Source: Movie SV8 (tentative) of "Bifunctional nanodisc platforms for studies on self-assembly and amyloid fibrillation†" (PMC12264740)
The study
The authors mix human amylin (hIAPP), a 37-residue peptide that forms amyloid in type-2 diabetes, with lipid nanodiscs (DMPC:DMPG 4:1, about 10 nm across) held by either a polymer belt (PMA) or a peptide belt (4F), and test how each affects amylin assembly. This is a cell-free experiment.

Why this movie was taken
It most likely belongs to the series SV3–SV8, in which freshly prepared hIAPP monomer is added to nanodiscs deposited on mica and imaged by high-speed atomic force microscopy. The file carries no caption, so the belt type, the peptide concentration (200 nM to 5 µM across the tests) and the moment of addition are unsure; it could instead be another movie of the set, such as SV10 (fibrils with 4F-nanodiscs). Single panel; there is no fluorescent marker, and brighter colour is taken to mean greater height. The printed clock runs from 0 to 119.25 s, about 0.75 s per frame. Scale bar 50 nm.

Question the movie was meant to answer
Does the surface, or do the particles on it, change over time, and if so how and where?

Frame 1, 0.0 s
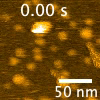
Lipid nanodiscs, each a small patch of DMPC:DMPG bilayer held by a polymer or peptide belt, most likely make up the separate round particles here. They sit on mica and measure about 10-15 nm across, close to the expected 10 nm once broadening by the AFM tip is allowed for. The DMPG lipids are anionic, and human amylin is cationic. In other membrane work, amylin binds such lipids through its N-terminal part and can fold into a helix. Depending on the peptide-to-lipid ratio and how tightly the peptide is held, the membrane can then either speed up amyloid nucleation or trap the peptide in a non-fibrillar state. The experiment asks which way belted discs push amylin, and whether the discs survive the encounter.

At the start, the discs are mostly dispersed, with a few touching pairs and some wider particles near 18 nm, perhaps fused or clustered discs. One assembly about 30 nm long stands much taller than the rest, so it is probably a stack of discs or a peptide-lipid aggregate. An elongated, grainy patch at the right edge could be spread lipid or aggregated peptide; height alone cannot tell them apart. No clear fibril is visible, and whether amylin has already been added is unknown.

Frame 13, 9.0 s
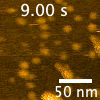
The tall assembly let go of the surface almost at once, so it was a loosely held cluster rather than anchored amyloid. It is already gone in the next scan, at 0.75 s, and its flat-cut lower edge at 0 s suggests it left mid-scan, either by itself or swept off by the tip. Ordinary discs occupy its site, so it probably rested on or beside them.

Most discs keep their spacing while the whole field drifts. Against that drift, one disc slides about 15-20 nm relative to its neighbours until it nearly touches the larger particle below it, showing that attachment to mica is weak enough for lateral diffusion. Two of the larger particles become smaller, and one nearby disc fades, consistent with shedding of a loosely bound disc, lipid or peptide, though tip disturbance could do the same.

A second grainy, tapered structure emerges from behind the scale bar; it was already there, and neither it nor the right-hand one shows convincing growth, so fibril elongation is not evident.

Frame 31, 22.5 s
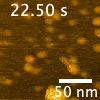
Some discs are weakly held and mobile while most stay anchored. Apart from the common drift, the main arrangement is kept, but one small disc below the left-hand pair appears to wander about 40 nm away from its neighbours, past a fainter particle that stays put. It moves in steps with pauses, as expected if it repeatedly unbinds and rebinds to mica, although the tip may be pushing it.

A tall, smeared particle sits on the narrow end of the tapered structure at 18 s and is gone by 20.25 s. That end then looks much as before, suggesting a transient contact rather than peptide added to a growing fibril. Another streaked object passes beside an upper disc at 18-20 s. This disc remains, but lower, possibly through loss of lipid or peptide or a poorer tip response.

Drift now exposes the tapered structure's rounded base and more of a tall, roughly 30 nm assembly at the lower edge. Neither provides evidence of amyloid elongation.

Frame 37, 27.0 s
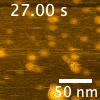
Two neighbouring discs in the upper group come together, the clearest rearrangement of this interval. At 22.5 s they are separate, one diagonally above the other. By 24.0 s a single wider particle about 16 nm across takes their place and keeps that form through 27.0 s, while the disc below holds its position in the common drift. The upper disc probably slid roughly 10 nm on mica until it touched its neighbour. The pair then stays together longer than a passing collision would, but contact, lipid fusion and peptide bridging would look alike at this resolution.

Near the lower left, another disc drops sharply in height between 24.0 and 24.75 s, leaving only a faint trace and later a streak. It probably detached or lost material, perhaps with help from the tip.

The tapered structure keeps its length and the tall lower assembly persists, so there is still no sign of fibril growth. The tall particle at the left edge was carried into view by drift, not assembled here.

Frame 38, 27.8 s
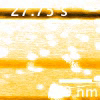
The discs keep their places through an abrupt disturbance, so most attachments to mica survive it. The whole surface seems to rise within one 0.75 s scan, but the mica between discs shifts too, in bands that run the full width along scan lines and partly reverse. A sheet of adsorbed peptide or lipid should not come and go this way, so this is most likely a jump in the height baseline. Adding amylin solution could jolt the cantilever like this, but the movie does not mark an injection, and an instrument adjustment would look similar.

The left-hand discs, the tapered structure and the tall lower assembly are all recognisable. Where the baseline is lower, the tapered structure still has its grainy texture. Discs look larger mainly because height is saturated, so this frame cannot show peptide binding or fusion. Particles remain near the lower-left site where a disc lost height, so any loss there may have been incomplete.

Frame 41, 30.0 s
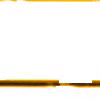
The discs and larger assemblies mostly seem to stay attached while the disturbance grows, so whatever is shaking the measurement has not stripped the surface. At 29.25 s, where the baseline briefly drops, the left-hand discs, the tapered structure and the tall lower assembly reappear in much the same arrangement, apart from small offsets that drift or scan distortion could explain. By 30.0 s height is saturated almost everywhere; one narrow strip still shows low mica, with a slight rise where the lower assembly sat.

Amylin or lipid coating the mica would build up and stay, whereas this apparent surface rises and falls several times within single 0.75 s scans, which strengthens the case for a baseline artefact. Repeated swings over more than 2 s would suit liquid being pipetted in, probably the amylin addition, better than a single adjustment, but repeated retuning or feedback instability remain possible. Peptide binding, disc loss and fibril growth cannot be judged until the baseline recovers.

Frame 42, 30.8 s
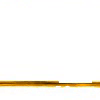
The fate of the discs is still hidden, because the height signal stays off-scale almost everywhere and this interval gives no evidence that amylin bound, discs left or fibrils formed. The one readable strip lies at nearly the same stage of the scan as at 30.0 s, now with higher ground along its lower side across the full width, and no disc can be made out in it. That uniform rise makes the earlier link between a slight bump and the lower assembly doubtful.

Peptide or lipid settling on mica would not be expected to spare the same band of scan lines, so a baseline artefact remains likeliest. Repetition at the same scan stage also weakens the case for liquid being pipetted in: feedback trouble, a partly withdrawn tip or image levelling could do this. Two frames cannot exclude amylin addition.

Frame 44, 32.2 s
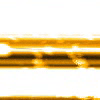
At least some particles are still attached to the mica, as local relief shows again where the baseline swings back into range. Two raised objects stand above the flat surface in the central strip: a compact one, possibly a disc or touching pair, and a wider, oblique one whose grainy texture recalls the tapered structure. A tall bulge at the left edge may be the large particle that drifted in earlier. With so few landmarks these matches are tentative, and the objects' outlines are distorted by the moving baseline, so their shapes cannot show fusion or fibril growth.

The mica between them looks smooth in this strip, which gives no sign of new particles crowding the surface, though a thin peptide layer would be missed. Most of the field remains off-scale. The readable strips now fall at several scan stages, so the earlier argument against liquid addition from a repeated stage weakens; amylin injection and feedback trouble both remain possible.

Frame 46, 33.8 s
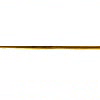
The state of the discs is hidden again, so the particles seen at 32.2 s can be neither confirmed nor ruled out. Height is off-scale everywhere except one strip narrower than a disc, which crosses the whole field along the scan direction. No disc stands out in it, but so thin a slice, taken while the baseline is swinging steeply, cannot show that discs have left. Its low zone tapers gradually toward the left, near where the tall left-hand particle had bulged. That could be the particle's flank, but the slope is too gradual to tell from a tilted baseline.

Losing the view again within 1.5 s fits a continuing measurement disturbance, not a peptide or lipid layer forming on mica. The disturbance has now lasted about 6 s, which amylin injection, repeated retuning or unstable feedback could all explain. Peptide binding, disc fusion and fibril growth remain unreadable.

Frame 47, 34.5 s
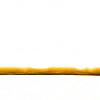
The discs' fate is still unknown, and this interval shows no binding, detachment or fibril growth. Height remains off-scale except in one strip, which has moved to a later stage of the scan and is about twice as broad as at 33.8 s. Two places along its early edge stay high for longer than their surroundings, one left of centre and a more irregular one toward the right. They could be the flanks of discs or larger assemblies still held on mica, but the left one has blocky, compression-like edges and neither shows a full outline, so they are weak evidence that particles survived.

Across the strip, height falls steadily and then jumps back off-scale along almost the whole width. Peptide or lipid collecting on mica would not follow the scan lines like this, so a swinging baseline still fits best. Amylin injection remains possible as its cause, but is not shown.

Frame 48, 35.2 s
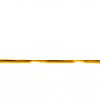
At least two particles probably remain attached to the mica, still held after more than 7 s of disturbance. Local relief rises at two places along the later edge of the readable strip, one left of centre and one toward the right, at nearly the same positions along the scan lines as the two high places at 34.5 s. There they lay on the earlier edge of a strip slightly further into the scan, so the two frames probably catch opposite flanks of the same objects. The baseline also slopes the other way across this strip, so a lagging height signal would not readily put bumps at the same two places.

This strengthens the weak evidence noted at 34.5 s, although compression still affects the left one. They may be the two objects seen at 32.2 s, but slices this thin cannot separate discs from larger assemblies. Most of the field remains off-scale, so amylin binding, disc loss and fibril growth elsewhere stay unreadable.

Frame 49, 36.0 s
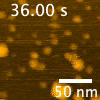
The discs and larger assemblies came through the disturbance still attached to mica, with no wholesale stripping, fusion or fibril formation. Height returns to range across the whole field within one scan, revealing dispersed discs, the left-hand cluster, the oblique tapered structure with its grainy texture and rounded base, and the tall assemblies at the left and lower edges. The two high places at 35.2 s line up with the left-hand cluster and the tapered structure's base, confirming them as real, anchored particles.

Low mica is visible between discs, so the apparent rise was a measurement artefact rather than a lasting, thick peptide or lipid coat; a thin, uniform amylin layer would be missed. The left-hand cluster still has all three members in their former places, including the disc touching its lower right, so even these contacts outlasted the disturbance. Several discs look faint or streaked along the scan, perhaps from weak attachment or imperfect tip tracking.

Three other recordings of this set lose height in the same way for about 6 s, so a deliberate step, such as adding amylin solution, is likelier than a chance fault, though nothing marks it. If amylin was added, it has produced no obvious remodelling yet.

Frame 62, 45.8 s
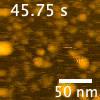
Low particles are gathering on the mica between the anchored discs, the first lasting change since the disturbance. Disc-sized spots number about 25 at 36.0 s, as they did before the disturbance, then about 34 by 41 s and 40 by 45.8 s, while bare ground falls from roughly two-thirds to half of the field. The main discs keep their arrangement within the common drift, so the newcomers are probably arriving from solution. Amylin added during the disturbance, alone or carrying lipid, would fit, but so would more discs settling; noisier tip tracking may exaggerate the effect.

Some arrivals are very loosely held. A tall particle appears beside the disc above the tapered structure at 44.25 s, sits on that structure's narrow end at 45.0 s, roughly 15 nm away, and is gone by 45.8 s, leaving a short streak nearby. It visited two sites and added nothing lasting to either.

A disc beside the tapered structure's narrow end, there since early in the movie, shifts and leaves between 37.5 and 40.5 s, so the structure looks slimmer. Its length stays near 35 nm within scan-to-scan variation, so there is still no sign of fibril growth.

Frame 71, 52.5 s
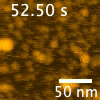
One disc joins the left-hand cluster, showing that discs can still move on mica and stick to each other. At 47.25 s it still sits apart above the larger disc, though blurred. By 48.0 s that spot is empty and a new lobe touches the larger disc's upper left flank, so it probably slid about 10-15 nm. The contact lasts through 52.5 s, producing a short chain whose separate lobes argue against full fusion. Amylin bridging could hold it together, but so could simple disc adhesion.

Another particle shows the opposite, a visit without capture. A tall one lands below the cluster at 47.25 s, stays for the next scan, hops about 25 nm sideways by 48.75 s and is gone at 49.5 s. The tip may have pushed it.

The tapered structure's rounded base narrows, mainly between 48.0 and 50.25 s, probably by losing a disc or lipid. It now looks more rod-like, but without clear lengthening, so this is not evidence of fibril growth.

The low material between discs keeps building up as blurred, roughly disc-sized patches, and bare ground falls a little further, to about two-fifths of the field.

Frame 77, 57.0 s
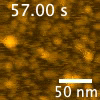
The mica between the anchored discs keeps filling, even as single low patches come and go from scan to scan. Bare ground falls from about two-fifths of the field at 52.5 s to one-third by 57.0 s, and disc-sized spots now number nearly 50, about twice as many as when the height signal returned. Weakly bound particles that arrive faster than they leave would give this flicker with a net gain, whether they are discs, lipid or peptide; tracking noise adds to the flicker.

The left-hand chain keeps its contacts through 57.0 s, so the disc that joined at 48.0 s has now stayed for about 9 s, longer than a chance collision would suggest. The chain's lower-right member becomes fainter and blurred, perhaps by losing lipid or moving under the tip, but it still occupies its site. The isolated disc above the tapered structure shrinks to a streak at 53.25 s and recovers, so it was probably poorly tracked or briefly displaced, not lost.

Drift brings the tall left-hand particle fully into view. It is compact and about 20 nm across, wider than one disc, so a disc cluster or peptide-lipid aggregate is likelier than a fibril end. The tapered structure does not lengthen, so amylin fibril growth is still not evident.

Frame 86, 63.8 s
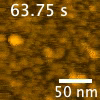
The low material between the anchored discs is becoming more continuous, as if weakly held particles were crowding together on the mica. Above the tall left-hand particle, several separate disc-sized spots at 57.0 s blur together from about 60 s and form one broad, low patch by 63.0 s, still there at 63.8 s. More peptide or lipid settling between the discs could fill the gaps, but so could spots moving during a scan, or poorer tip tracking. Low height and lost outlines do not show that the bilayers fused.

The left-hand chain also becomes more compact. Its two upper lobes, distinct until about 59 s, read as one oblong particle from 61.5 s, so the disc that joined at 48.0 s has either pressed closer, merged or lost height. The faint member beside it regains a rounded outline, so it was not lost.

The tall particle keeps its width of about 20 nm, and the tapered structure does not lengthen, so amylin fibril growth is still not evident.

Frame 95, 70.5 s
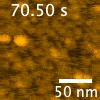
The low layer between the anchored discs is still closing, with only about an eighth of the field left bare at 70.5 s against nearly a quarter at 63.8 s, yet it opens in places as it fills. Just right of the left-hand cluster, ground that carried low material at 63.8 s becomes a darker, lower gap from about 66 s. The gap keeps its place within the common drift through 70.5 s, which suggests that weakly held peptide or lipid left or moved aside, though the tip may have helped. The cluster's faint right-hand member loses its rounded outline by 64.5 s and is only a low smear at 70.5 s, so it probably shifted, flattened or partly detached. The oblong main part stays anchored.

Above the tall particle, the broad patch partly resolves into separate spots by 69.0 s. This weakens the idea that its discs had fused and favours loose crowding or blurred tracking.

The tall particle stays nearly 20 nm wide along the scan, and drift brings a neighbour into view beside it, with the gap between them unchanged. Drift also carries the tapered structure partly out of view, so its length can no longer be judged; no new fibril appears elsewhere.

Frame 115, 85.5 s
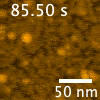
The discs in the left-hand cluster stay in contact while they rearrange. The smaller one, on the upper left of the larger at 72.8 s, stands directly above it by about 80 s and on its upper right at 85.5 s. The larger disc only follows the common drift and the centres stay about 10 nm apart, roughly one disc width, so the small disc probably pivots around its partner, held by weak adhesion or a flexible amylin bridge. The separate lobes argue against the merger considered at 63.8 s.

The low layer around them is now nearly continuous and becoming smoother. Less than a tenth of the field is still bare by 85.5 s, and the gaps shrink toward small pits. The tall particle fits this picture: it narrows from about 17 to 14 nm in both directions and stands less far above the ground, as expected if low material rises around its foot, although shedding of lipid or peptide could contribute. Its neighbour changes from an elongated to a round outline about 12 nm across as drift carries it away from the edge of the scan, where shapes are stretched, so no loss of material is needed there.

Drift shows the lower assembly to be at least two touching lobes, more like clustered discs than a fibril, and no fibril appears.

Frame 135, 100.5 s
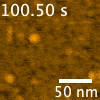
The low layer closes over almost all the mica, and the discs lose relief against it, while the tallest particle stays anchored. Bare ground is down to a few per cent of the field by 100.5 s, the remaining gaps are small pits, and the surface between particles is clearly smoother. A thin film of lipid or peptide built from the crowded low particles would do this; a blunter tip could add to the smoothing.

The pivoting pair at the former left-hand cluster comes apart: the small partner is reduced to a streak at 87.0 s and gone by 87.75 s, a faint spot lies on the other side at 90.75 s, and a single disc remains from 93 s, fading by 100.5 s. The contact was probably reversible, which argues against full fusion. The disc beside the tall particle also dims, and an isolated one below it fades slowly, remaining visible to about 98 s and barely above the ground by 100.5 s. Burial in the rising layer is a simple explanation, with lipid loss or detachment also possible.

Drift brings in a grainy structure about 25 nm long. It looks rod-like only after narrowing by about 97 s, on leaving the stretched edge of the scan, without lengthening, so it is not evidence of amylin growth.

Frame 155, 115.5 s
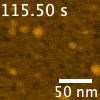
The discs hold their anchorage while their apparent heights fluctuate on a now nearly even ground, so the fading seen at 100.5 s was at least partly reversible. The small disc beside the tall particle stays dim until about 104 s, regains relief by 106.5 s, dips again near 112.5 s and is distinct at 115.5 s, in the same place relative to its neighbour. The disc left over from the former cluster, to the right, likewise rises by about 104 s and falls again by 111 s. Steady burial or permanent lipid loss would not reverse like this, so loose binding, tilting or varying tip contact probably acts on top of the layer's slow closure.

The lower-left disc shows the same pattern: it drops from about 106 to 111 s, recovers much of its relief by 114 s, and is slightly smaller and oblique at 115.5 s. It has not left, and lasting loss of lipid or peptide is uncertain.

The grainy structure does not lengthen. It thins at its middle around 107-110 s, then looks continuous again, so it could be two loosely joined particles. The tall particle keeps its width of about 14 nm. If amylin is present, it has produced no visible fibril elongation here.

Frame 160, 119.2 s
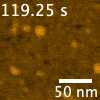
The discs end the movie anchored, with fluctuating heights, on ground that has become almost even, and nothing elongates. The tall particle stays near 14 nm across, and the small disc beside it keeps its place. The isolated disc on the right changes little. A faint particle at the lower centre, lowest around 116 s, becomes distinct again from 117.0 s, while another above it fades to the level of the ground by 118.5 s. Opposite changes in neighbouring particles cannot come from a common shift in height baseline, although the even ground itself still fits a thin peptide or lipid layer around them. Individual discs are probably binding loosely, tilting, or exchanging peptide or lipid, although tip contact could still contribute.

The grainy structure dims at its lower end at 117.75 s and recovers without lengthening. Across about two minutes, the discs moved, touched and separated, and the ground between them filled in, but no fibril grew. With amylin addition unconfirmed, this cannot show that the discs suppress fibrillation.

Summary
Belted lipid discs sit on mica, held weakly enough that some slide, touch and separate. Amylin could bind their anionic DMPG lipids, but its presence here is unconfirmed. A tall aggregate present at 0 s is gone by 0.75 s. By 22.5 s a few discs have slid 15-40 nm while most stay anchored.

From about 27.8 to 35.2 s the height signal goes off-scale, most likely a baseline artefact, perhaps from liquid addition. At 36.0 s the main discs and larger assemblies are still in place. The ground between them then fills steadily: disc-sized spots double from about 25 to nearly 50 by 57.0 s and crowd into a low layer. Bare mica falls from roughly two-thirds of the field at 36 s to an eighth at 70.5 s and a few per cent at 100.5 s, and the surface becomes nearly even by 119.25 s.

A disc joins the left-hand cluster at 48.0 s. The cluster's small disc pivots around its partner by 85.5 s and is gone by 87.75 s. Late on, disc heights fluctuate partly reversibly. No structure lengthens into a fibril.

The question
Mostly answered. The surface does change, and the main change is the progressive filling of bare mica by low material after 36 s, first as separate particles, then as a layer with shrinking pits. Before the disturbance the spot count shows no such trend. Individual particles also move, pair, separate and fluctuate in height (9.0, 48.0, 85.5-93 and 104-119.25 s), while the tallest stay anchored but stand less far above the ground. The whole-field "rise" at 27.8-35.2 s is not a credible surface change, because the same particles return at 36.0 s.

The movie cannot say whether amylin caused the filling. Injection is unmarked. Three other recordings of the set show a similar blackout of about 6 s; in one of them (file s010) the ground later fills in the same way over several minutes, while in another (s012) it stays open, so the blackout alone is not enough. Drift, tip contact and display levelling limit the measurements. No fibril grew within two minutes, too short to judge inhibition.

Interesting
1. The ground fills as discrete low particles that crowd, lose their outlines and leave only small pits. A lipid film spread from arriving discs, or a peptide-lipid film, could explain this. In other work, one kind of polymer-belted disc exchanges lipid within seconds, partly through collisions [PMC5381093]. Confidence is high that the ground fills, low on what fills it. Test: scratch the layer, measure its step height, and compare amylin-only, disc-only and buffer-only additions.

2. The cluster's small disc keeps its roughly 10 nm spacing while changing sides, then is lost from view. This suggests reversible, rotatable adhesion rather than bilayer fusion. Confidence is moderate for contact and low for amylin bridging. Test: measure contact lifetimes against amylin dose, salt and DMPG content, with lipid-mixing FRET for fusion.

3. Particles dim and regain height on the nearly closed layer, some in opposite directions at 117-119.25 s. Tilting, rebinding or peptide exchange could cause this. Confidence is moderate that it is local and low on mechanism. Test: vary tip force, record trace and retrace, and combine with single-molecule fluorescence of labelled amylin.

